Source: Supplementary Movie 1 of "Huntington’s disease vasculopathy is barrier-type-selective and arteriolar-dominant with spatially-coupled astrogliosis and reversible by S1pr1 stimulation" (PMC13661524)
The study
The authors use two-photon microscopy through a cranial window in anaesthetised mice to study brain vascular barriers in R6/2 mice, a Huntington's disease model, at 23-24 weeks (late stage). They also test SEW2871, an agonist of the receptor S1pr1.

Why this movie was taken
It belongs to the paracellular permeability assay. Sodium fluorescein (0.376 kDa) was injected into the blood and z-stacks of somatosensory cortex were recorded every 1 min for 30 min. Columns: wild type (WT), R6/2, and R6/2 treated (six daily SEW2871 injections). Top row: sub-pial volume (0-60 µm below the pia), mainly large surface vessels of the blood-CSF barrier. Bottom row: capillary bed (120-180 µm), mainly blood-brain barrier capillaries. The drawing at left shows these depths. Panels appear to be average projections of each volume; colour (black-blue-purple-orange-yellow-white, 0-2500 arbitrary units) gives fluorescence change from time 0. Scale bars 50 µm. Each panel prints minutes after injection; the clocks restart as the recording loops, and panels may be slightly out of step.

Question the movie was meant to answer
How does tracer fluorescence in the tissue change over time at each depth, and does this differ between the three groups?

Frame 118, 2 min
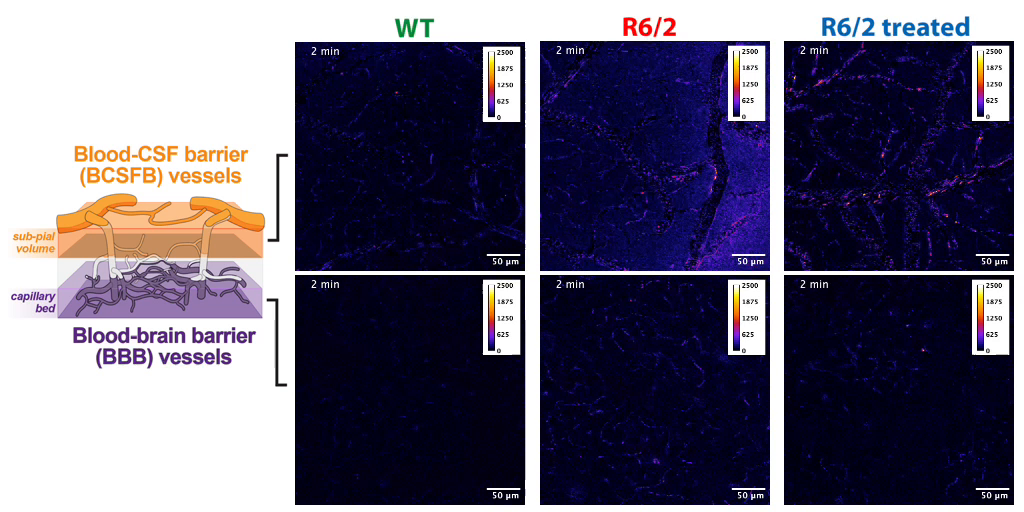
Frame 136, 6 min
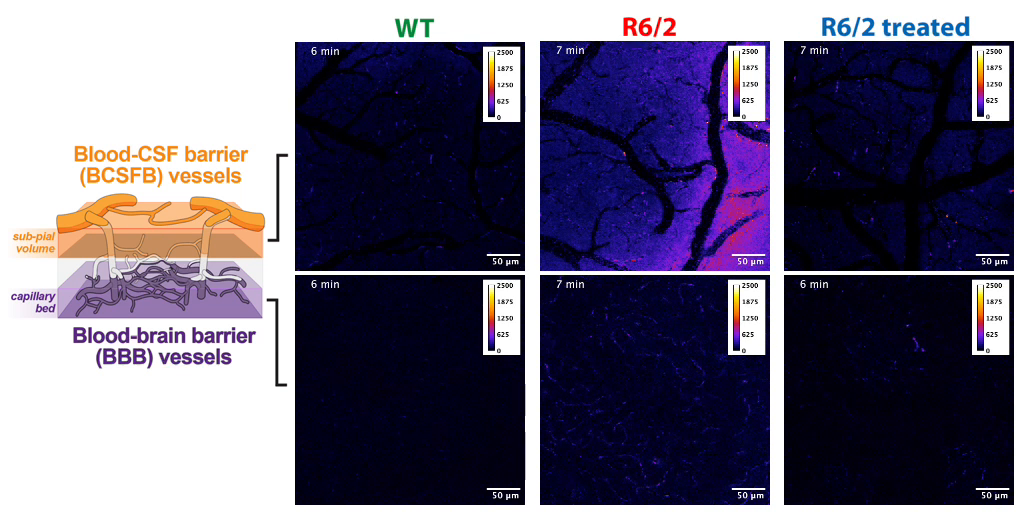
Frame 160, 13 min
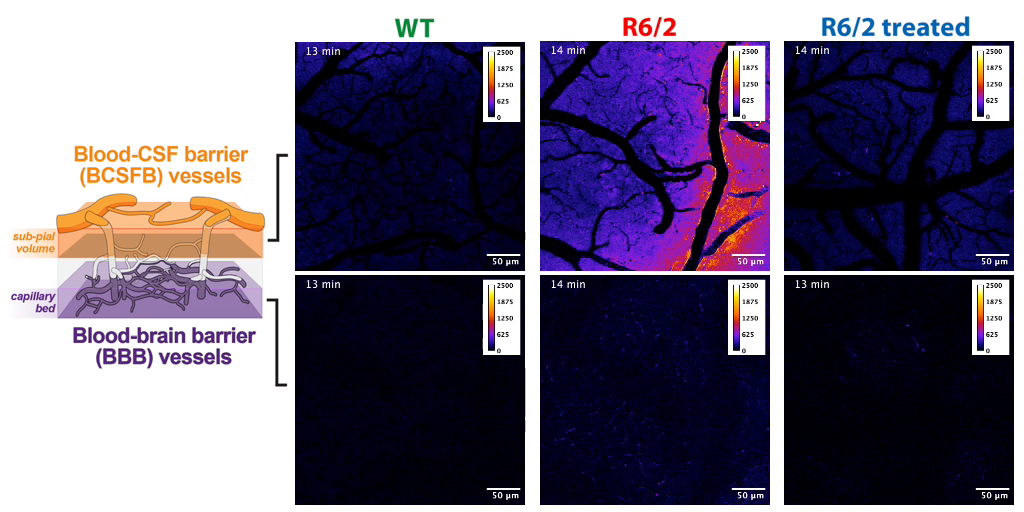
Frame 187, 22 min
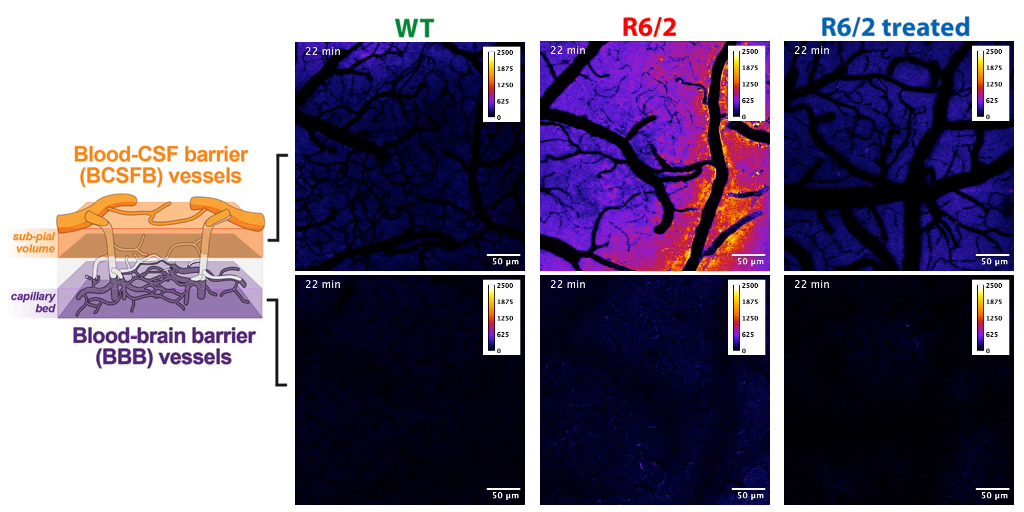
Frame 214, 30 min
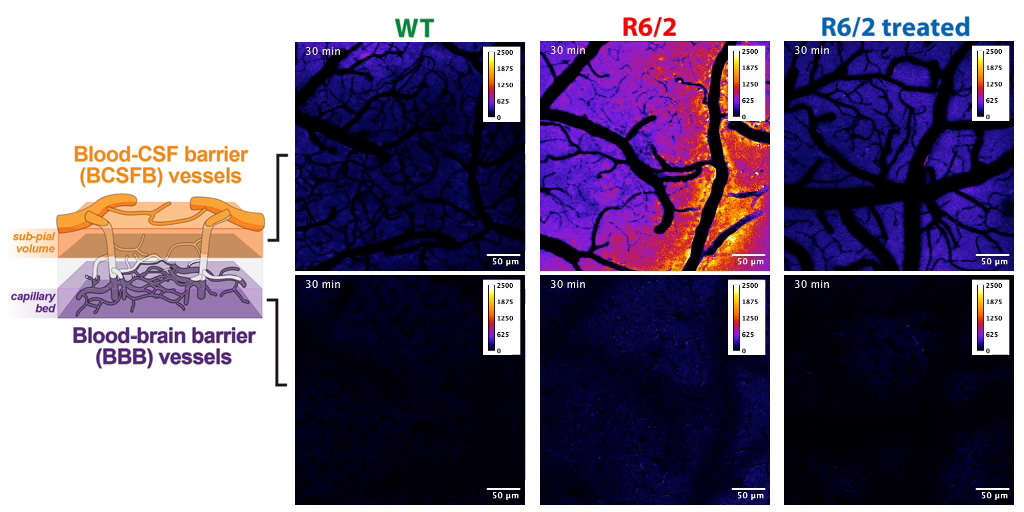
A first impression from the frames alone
Leak is strongly one-sided: tissue on one flank of a single surface vessel loads first and most. Frames: by 2 min the haze is stronger on one flank of the trunk. By 6-7 min that flank reads roughly 600-700 units, far above the other side, and an outward-falling gradient remains at 30 min. The early step occurs across one vessel width. Knowledge: a 0.376 kDa solute should cross tens of micrometres of brain extracellular space within minutes. Inference: late-stage barrier failure may be focal, confined to particular vessel segments or leptomeningeal entry points. Alternatively, the trunk and its perivascular sheath or glia limitans may act as a local diffusion barrier. A field average would hide this pattern.

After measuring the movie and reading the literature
Brain-surface leak is patchy, not split by vessel
In the one untreated Huntington's-model mouse shown, dye builds up first in a patch on one side of a surface vessel, but brightness falls off smoothly across that vessel rather than stopping at it, and by 30 minutes the tissue right beside it is almost equally bright on both sides.

In one untreated R6/2 mouse, leaked dye does not load the brain surface evenly. That is 1 field in 1 animal; the paper's three other movies do not map this tracer, so repetition is untested.

Decoding the colours confirms the early imbalance. Tissue right of the trunk vessel holds 230 units against 158 on its left at 2 min, and 539 against 408 at 6-7 min, in 4 of 4 row blocks. By 30 min the ratio is 1.07. This decline survives every placement of the colour scale that I tried.

The reading of a leak split by the vessel does not survive. Gradients fitted on each side meet at the trunk, with no positive step at 7 of 7 times. The trunk lies on a slope whose summit is about 35 µm to its right, beside a smaller vessel bright on both banks. There is thus no sign of a perivascular or glial wall to sideways spread.

Focal leak is partly supported. After removal of a smooth field surface, 2 of 4 R6/2 surface vessels show a bright ring at 30 min: the trunk securely, in 11 of 11 row blocks, and its right-hand neighbour on only two blocks. None of 5 WT vessels or 3 treated vessel trees does, although those fields are so dim that this is a weak negative. Even deep capillary speckle speaks against large uneven illumination.

Several measurements go the other way. A single fixed pattern carries 99.1% of the signal. The halo stays 61-72 µm long from 4 to 30 min. The deep panel trends the same way left to right, though block-by-block agreement is weak (r = 0.23). Wall rings are small beside the wide gradient, and the contrast with distant tissue depends on colour-scale placement. Window tilt or local surface disturbance after dura removal therefore remains a serious rival, about 35%, against about 55% for patchy leak. Vessel type and cause are untested.

The paper averages 100 regions per animal and does not, in the passages read, describe within-field variation, though it mentions leakage hot-spots and shows neighbouring vessels differing for albumin. Its Fig. 1d could not be opened. Unequal leak among single vessels is already known in other disease models (PMC12543165). What remains new is a single unreplicated example; regrouping the existing regions by nearest vessel in all seven R6/2 mice would settle it.

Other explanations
1. Depth or window tilt, uneven detection, or local surface damage in the acute window (dura removed, agarose): about 35% as the main cause of the wide gradient. For: fixed pattern, constant decay length, and a left-to-right trend in the deep panel (about 11 to 54 units). Against: only weak block-by-block agreement between depths (r = 0.23, 82 blocks), even capillary speckle, falling flank ratio, wall rings. The authors' 70 kDa dextran control does not exclude a small-molecule leak from surgery.
2. Trunk, sheath or glia limitans as lateral barrier: about 5%. Against: no positive step at any of 7 times; convergence to 1.07.
3. One-sided leak from the trunk wall itself: about 5%. Against: peak about 35 µm away beside another vessel.
4. Baseline subtraction, with falling blood haze lowering early gain unevenly: a contributor that could by itself produce part of the falling ratio; not measurable here.

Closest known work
Nearest opened: PMC12543165 (passages): two-photon single-vessel leakage by arteriole, capillary and venule in status epilepticus and neuroinflammation; concludes breakdown 'is not spatially uniform'. Same: leak differs between individual vessels. Different: disease, and pial vessels left out. What is left as new: only that one late-stage R6/2 field shows unequal small-solute loading around large surface vessels.
PMC13661524 (source, opened): same data, general vessel-type claim, NaFluo averaged.
PMC6877292 (opened): same group's NaFluo assay and SEW2871 in ApoM-deficient mice; vessel-type differences for albumin transcytosis, NaFluo averaged over parenchyma.
PMC5259798 (not opened, abstract): early BBB disruption in R6/2.
PMC10414006 (not opened, abstract): MRI leakage hotspots in small vessel disease.

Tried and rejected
Trunk as boundary: no positive step at 7 of 7 times.
Wall ring after removing a cubic field surface: 2 of 4 R6/2, 0 of 5 WT, 0 of 3 treated; supports only the trunk strongly.
Colour-bar placement: flank ratio robust, right-to-far-left ratio not. With the zero placed lowest, that ratio only moves from 2.7 to 2.2 and does not fall between 2 and 6.5 min, so I dropped the earlier 4.4-to-2.4 figure. The size of the left-hand floor (58 to 471) depends on the same placement.
Pure illumination gain: no left-right speckle bias of the needed size, but speckle also reflects blood flow.
Single spreading burst: decay length constant, rejected.
Deep panel: very dark and poorly decoded; its trend is indicative only.
Failed scripts: a check (missing file, rerun); a check stopped after its main tables.

